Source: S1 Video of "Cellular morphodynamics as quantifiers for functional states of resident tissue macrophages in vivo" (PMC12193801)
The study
The authors use two-photon intravital imaging of resident tissue macrophages in the peritoneal serosa of anaesthetised mice, and a segmentation pipeline that measures each cell's size and shape over time under different conditions.

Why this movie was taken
It illustrates the measurements on one example cell at rest, without added stimulus. Mice are LysM-Cre x tdTomato; the grey signal is the macrophage fluorescence, shown as a 2D projection of a z-stack (12 planes, 3 µm apart). Top: the cell with its whole outline (blue), fixed area outline (white; from a 97% threshold on the time-integrated movie, so it does not change), convex hull (orange line and shading) and longest protrusion length (black line). Bottom: full time courses of area (whole, mobile, fixed), perimeter, solidity, convexity, circularity, aspect ratio, angularity, protrusion length, protrusiveness and dynamic area change (DAC); orange dots mark the current time. The time axis runs from 0 to about 490 s over 62 frames, roughly 8 s apart. Scale bar 10 µm.

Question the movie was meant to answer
How, if at all, do the outline, size and shape of a single resident macrophage change over minutes in living tissue?

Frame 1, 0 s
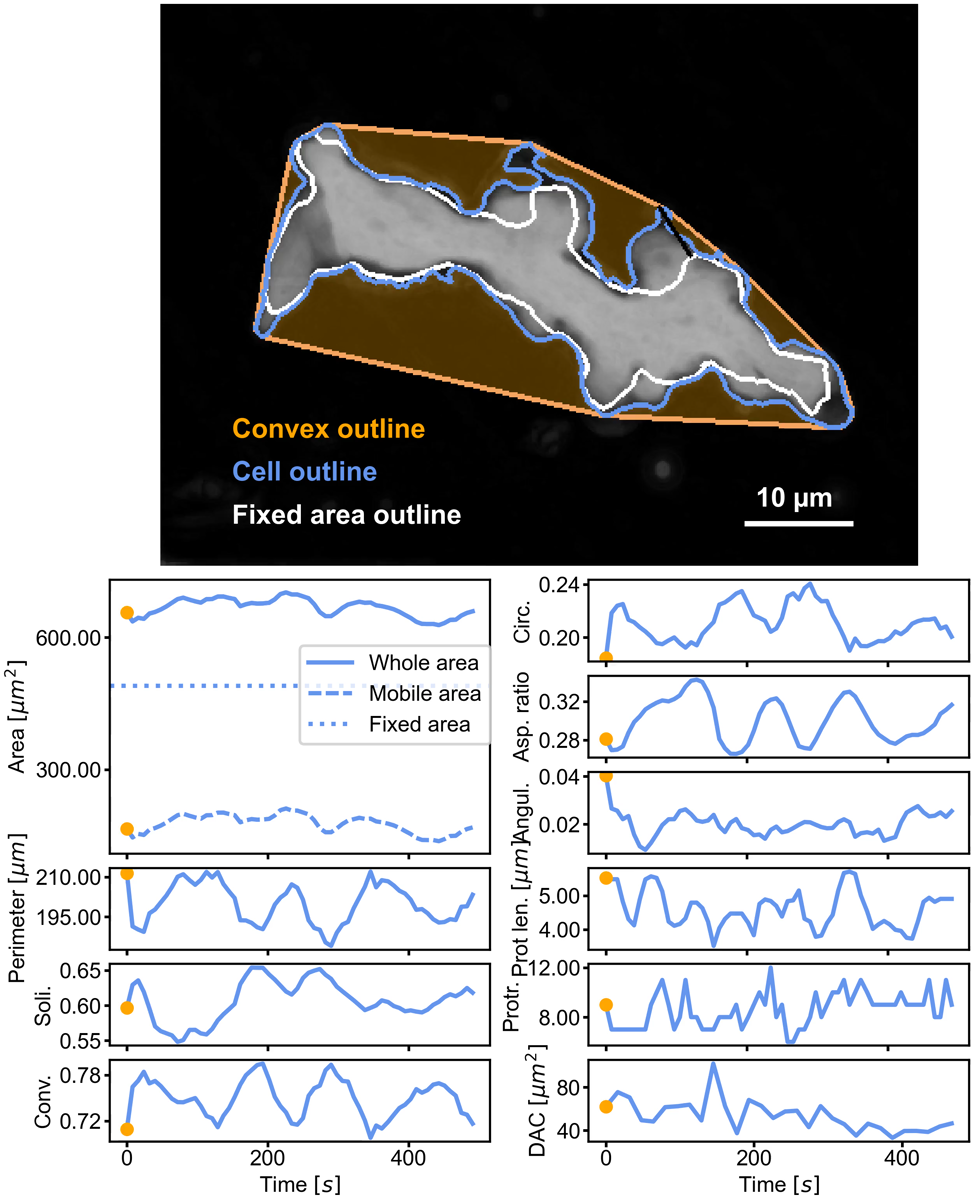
This is a single resident macrophage of the peritoneal serosa, labelled by tdTomato because its lineage expressed LysM-Cre. Resident tissue macrophages are known from other work to stay largely in place while sampling their surroundings with protrusions. Actin polymerisation pushes thin membrane sheets and fingers outward, and actomyosin contraction and membrane retrieval bring them back; neither actin nor myosin is labelled here. The experiment asks how much of this surveillance goes on at rest, by separating a persistently occupied body from a changing margin.

At the start the cell is elongated, roughly 55 µm end to end, and already irregular rather than rounded. A continuous bright trunk fills most of the fixed area (about 490 µm²), while some 165 µm² of the roughly 655 µm² footprint is mobile. That mobile share lies in dimmer rims and lobes at both tips and along the flanks, probably thin lamellar cytoplasm holding less tdTomato per pixel. One flank carries a narrow, hooked extension and a broader lobe, leaving deep bays between them; the low solidity (about 0.60) and nine counted protrusions, the longest about 5.5 µm, fit a cell reaching in several directions. One frame cannot show which are advancing or withdrawing.

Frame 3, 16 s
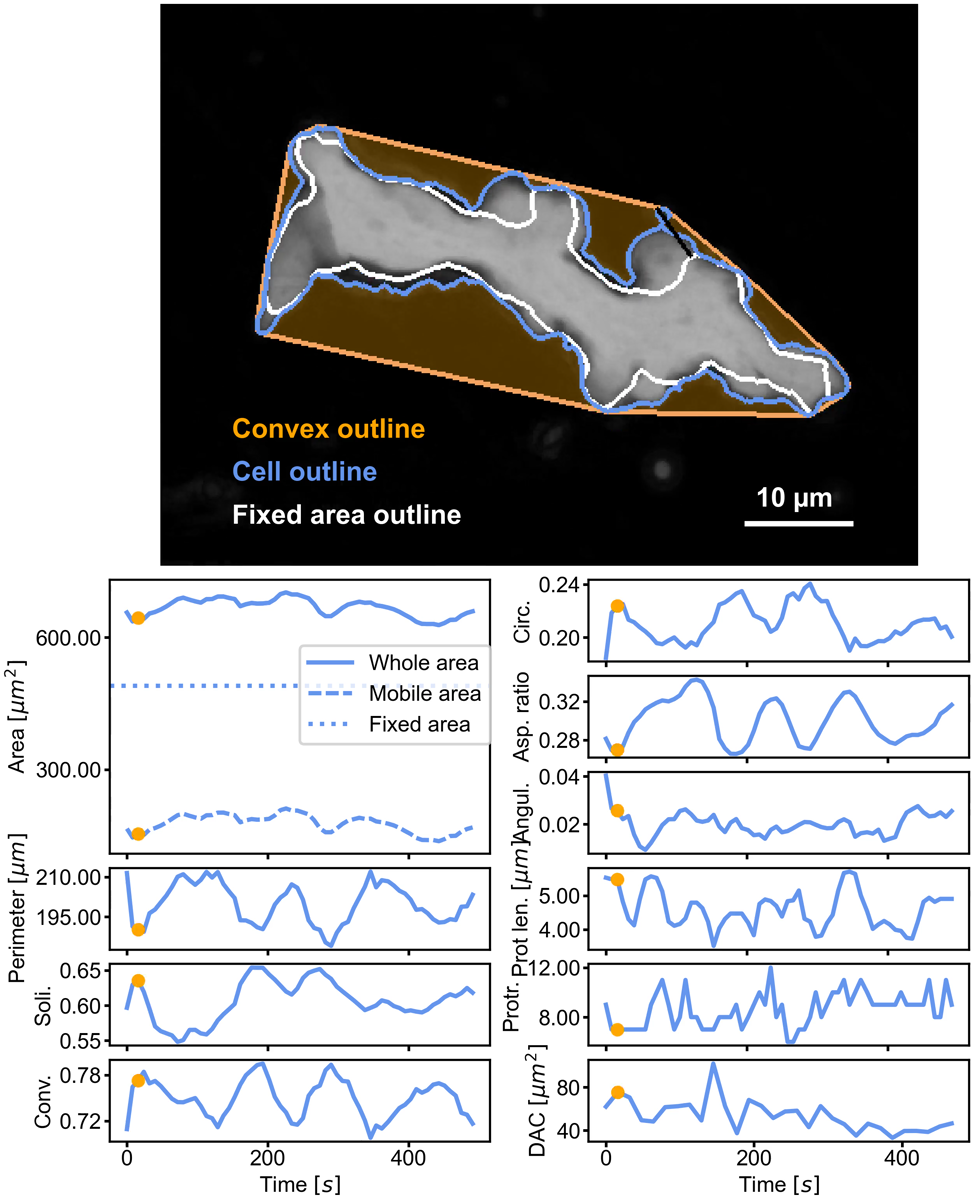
The macrophage is redistributing its margin while the body stays put: it loses ground in some places and gains it in others, so total area falls only slightly, to about 643 µm². The hooked extension is gone by 8 s and does not return by 16 s, and the far tip beyond the lobes draws in by roughly a micrometre. Meanwhile the lobe beside the lost hook bulges out, and a shallow rim spreads along the opposite concave flank. Losing the hook smooths the cell, with perimeter falling from about 211 to 190 µm, solidity rising to about 0.64 and protrusions dropping from nine to seven, while the longest protrusion persists at 5.5 µm.

Local actin turnover and contraction could produce such neighbouring gain and loss. However, about 4 µm lost within 8 s is fast, and the hook held almost no visible tdTomato, so a thin process falling below threshold is an alternative to true retraction.

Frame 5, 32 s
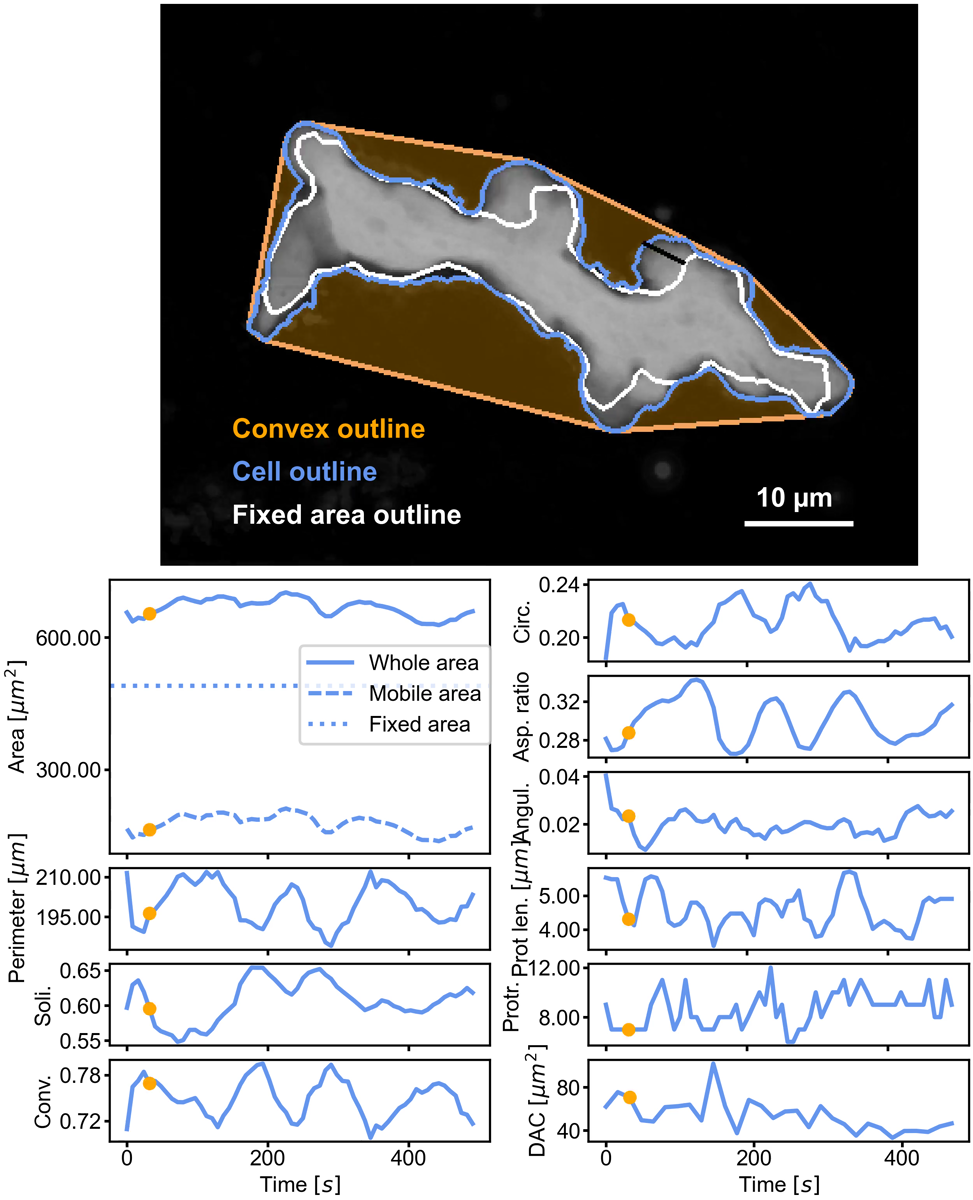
The macrophage now extends at several separate sites while withdrawing between them, and its body does not move. The mid-flank lobe swells outward by about 1 µm through both intervals, and the foot on the opposite flank advances nearly 2 µm. Both fill with dim tdTomato, so these are probably real cytoplasmic advances. At 4–7 µm/min they suit actin-driven lamellar growth, although pressure-driven bulging could also give such rounded fronts. One arm of the forked end edges outward by about 0.5 µm; the other gains a faint ragged rim of roughly 8 µm², but a speckled haze appears outside the cell beside it, so this rim may not be membrane.

Meanwhile the neighbouring lobe loses its pointed tip by 24 s and becomes blunt, taking the longest protrusion from 5.5 to 4.3 µm. The shallow rim along the concave flank recedes almost to the fixed outline; both lost regions were faint, so threshold effects may contribute.

Area reaches about 655 µm², a rise no larger than the doubtful rim, so the clear gains and losses nearly cancel. Growth at projecting sites beside withdrawal in the bays lowers solidity to about 0.60 and raises perimeter to about 196 µm, while protrusions stay at seven. The cell is enlarging existing projections rather than adding new ones.

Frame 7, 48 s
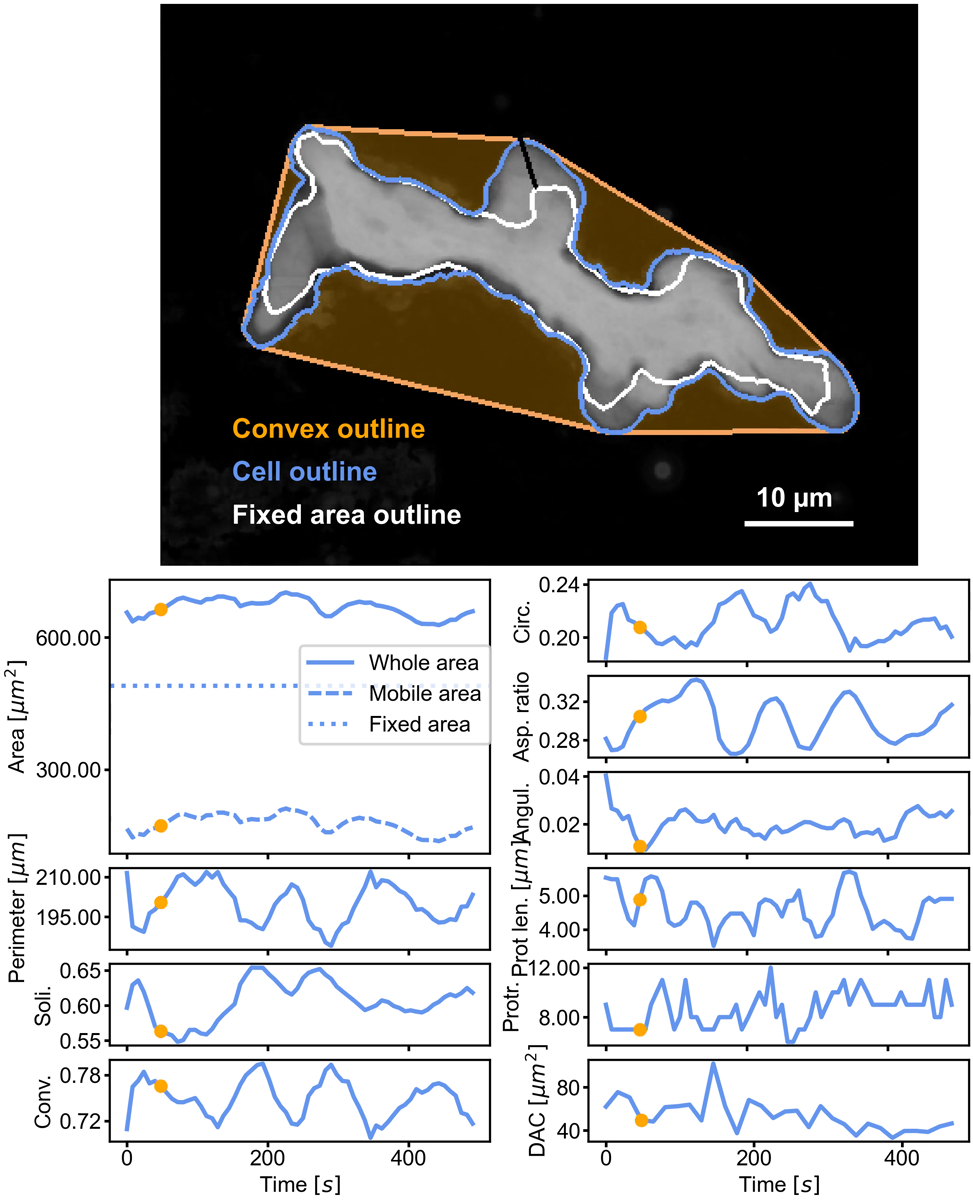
The macrophage is concentrating its outward growth in fewer places, reaching further into its surroundings while adding little footprint. The mid-flank lobe advances nearly 2 µm and narrows from a broad dome into a blunt peak, still filled with dim tdTomato. This sustained growth at about 6-7 µm/min favours focused actin assembly at its tip over uniform pressure-driven swelling, but does not exclude pressure. The neighbouring lobe draws back by nearly as much, roughly 1.5-2 µm, so the longest protrusion is now on the mid-flank lobe, at about 4.9 µm. The far tip also grows outward by about 1.5-2 µm on one side, while the foot nearly stalls.

Area rises only about 10 µm², to 665 µm², but solidity falls to about 0.56: the convex hull expands by some 80 µm² as projections advance and the bays stay open. DAC for this 16-s step is about 70 µm², several times the net change, so margin is still being exchanged quickly. Protrusions remain at seven: this is remodelling of existing projections around a stationary body.

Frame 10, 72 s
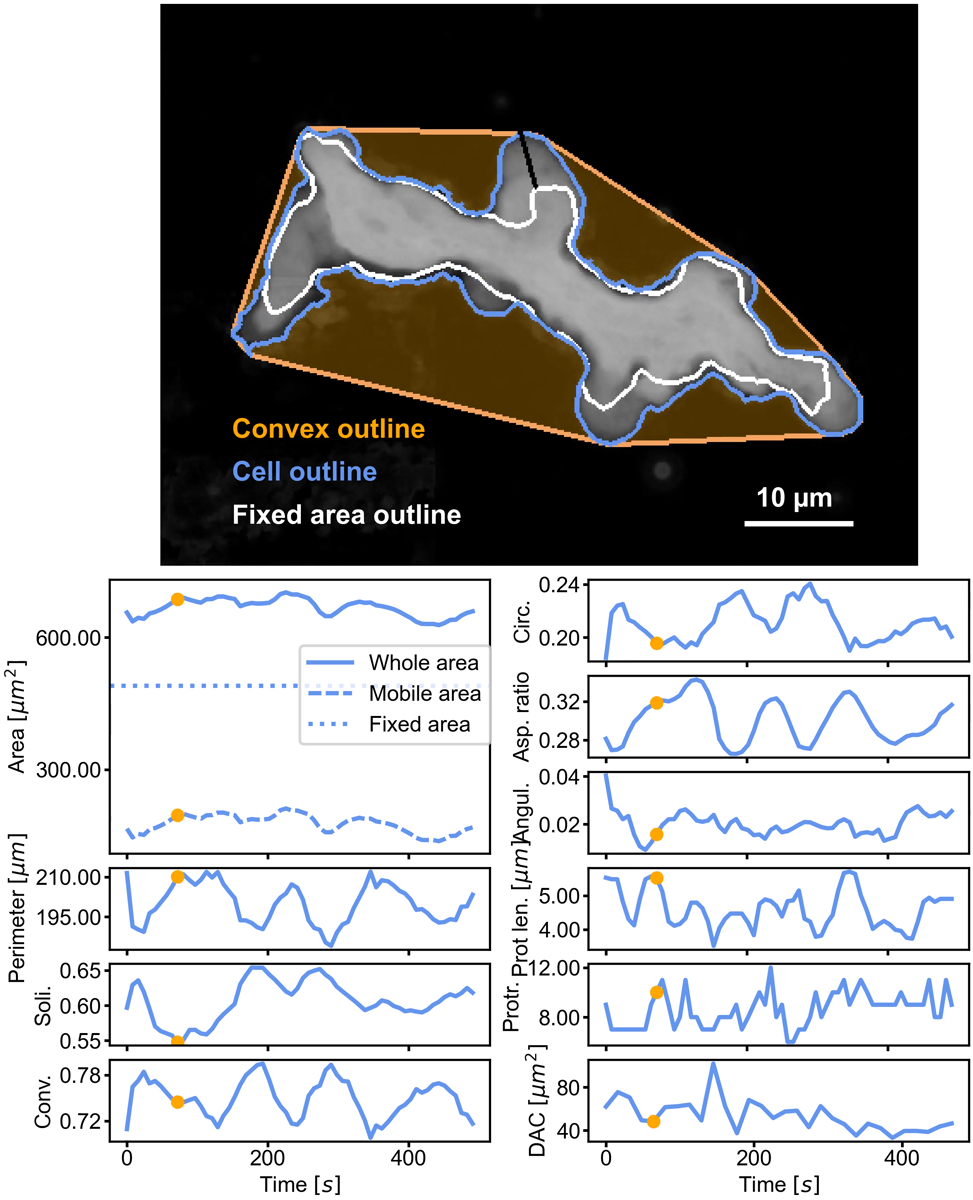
The macrophage shifts from enlarging existing projections to starting new ones, and its footprint grows by about 23 µm² to roughly 687 µm². A small step appears on the concave flank at 56 s and swells into a bulge nearly 2 µm deep by 72 s; another rounded bump forms at a shoulder of the forked end. The counted protrusions rise from seven to ten. The flank bulge holds visible tdTomato and grows across successive frames, so it is probably new cytoplasmic protrusion, by local actin assembly or pressure-driven blebbing; the ragged rim beside the forked end is fainter and less certain.

The older sites slow: the mid-flank lobe gains under 1 µm, its length levelling near 5.5 µm from 56 s, while the foot advances about 1 µm and the forked end's outer corner sharpens. The neighbouring lobe withdraws along its inner side. With the body stationary and solidity at its minimum (about 0.55), the cell is sampling more sites at once without migrating.

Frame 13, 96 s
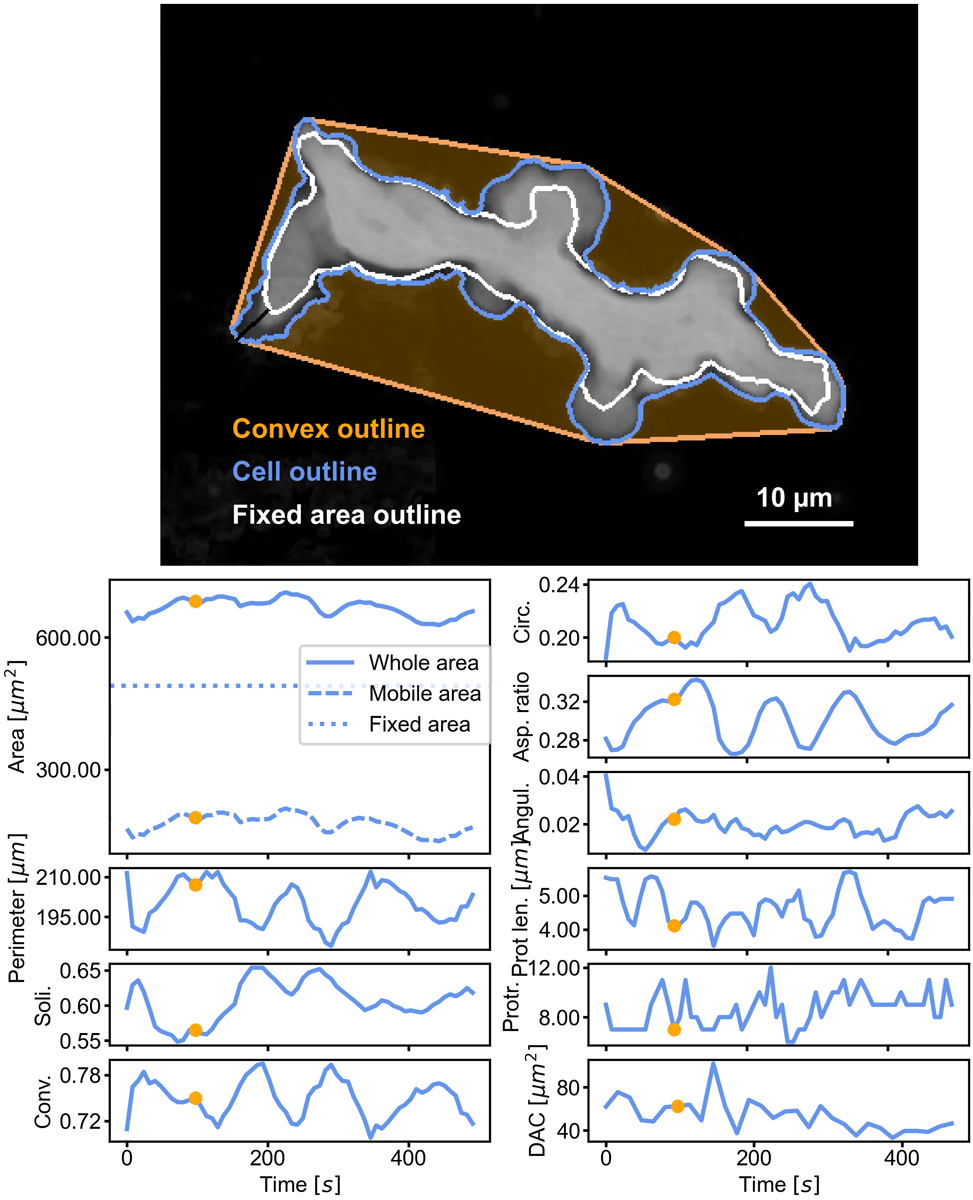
The macrophage reverses its main reach, turning the forward-pushing mid-flank lobe into a broad, blunt one. The far flank bulges first at 80 s, then the tip drops and the near flank spreads by 88 s. By 96 s the tip has withdrawn about 2 µm and the lobe has widened by nearly 4 µm, still filled with dim tdTomato, so cytoplasm is probably shifting sideways rather than fading below threshold. Actin assembly may have moved from tip to flanks, or contraction may be squeezing the lobe outward; neither can be distinguished here.

The opposite far tip also draws back over 1 µm, while one arm of the forked end gains nearly 1 µm. The longest protrusion, only about 4.1 µm, is now assigned to the other arm's faint outer corner, where haze outside the cell makes the true edge doubtful. Gains nearly balance losses: area slips to about 684 µm² while about 61 µm² of margin is exchanged between 80 and 96 s (DAC).

Protrusions peak at eleven, then fall to seven, so the earlier rise in count was brief; the concave-flank bulge nevertheless holds its shape and size.

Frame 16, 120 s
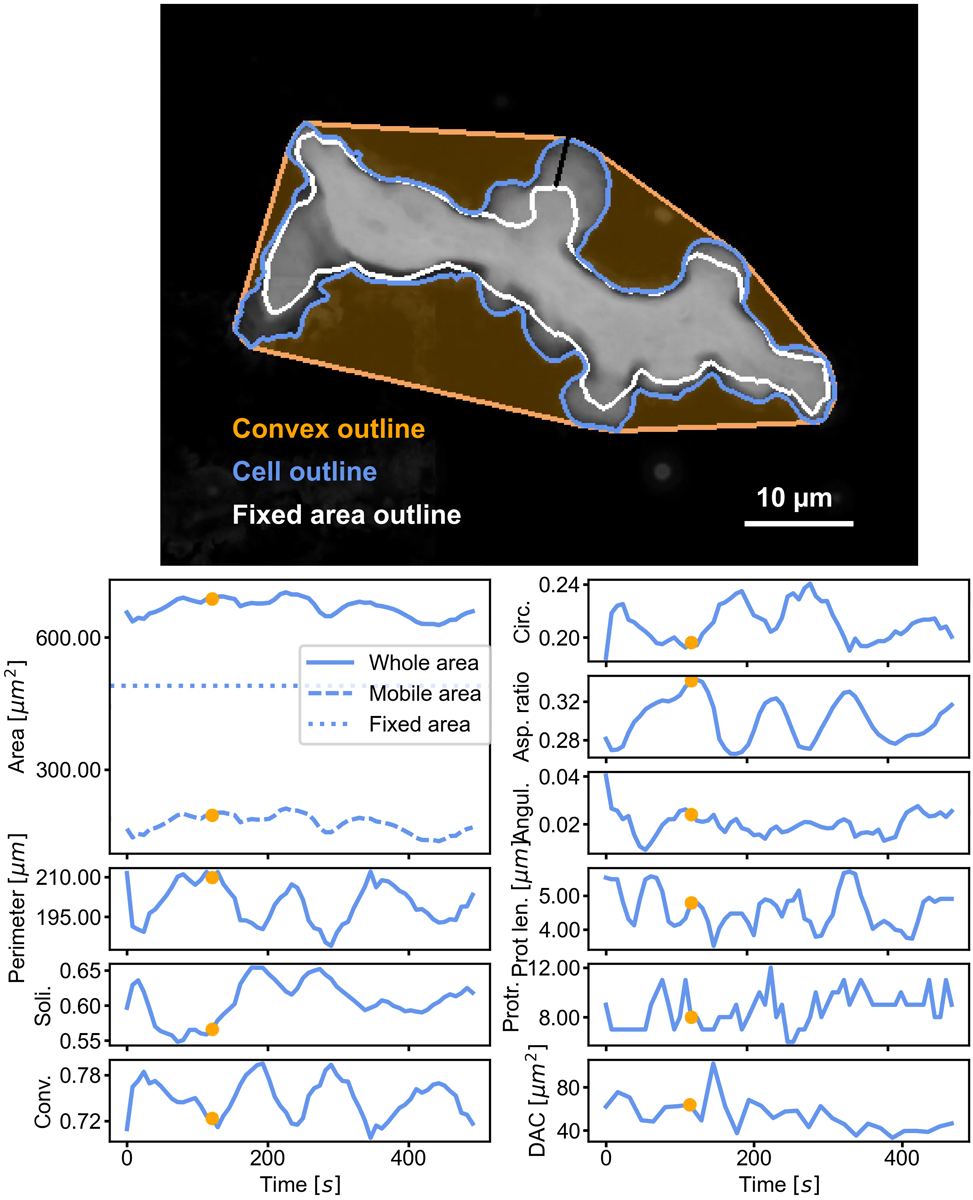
The macrophage reuses its mid-flank reaching site while opening another nearby, so it keeps sampling without moving its body. The lobe's tip regrows by about 2 µm, a pace of roughly 5 µm/min, while its broad near flank first slopes down and then draws back by a similar amount, leaving a stepped shoulder. This reversal of the earlier sideways spread suggests that growth or contraction is repeatedly repositioned within one lobe; whether cytoplasm flows from flank to tip is a guess.

A bulge between the older concave-flank bulge and the foot first shows at 112 s and projects nearly 2 µm by 120 s. Its dim tdTomato favours real protrusion, by actin assembly or blebbing. The adjacent foot withdraws about 1 µm, the far tip slightly less, and the forked end's corner blunts, returning the longest protrusion (about 4.8 µm) to the lobe.

These gains slightly exceed losses: area reaches about 688 µm² while convexity falls to 0.72, so the margin becomes more indented with little extra footprint.

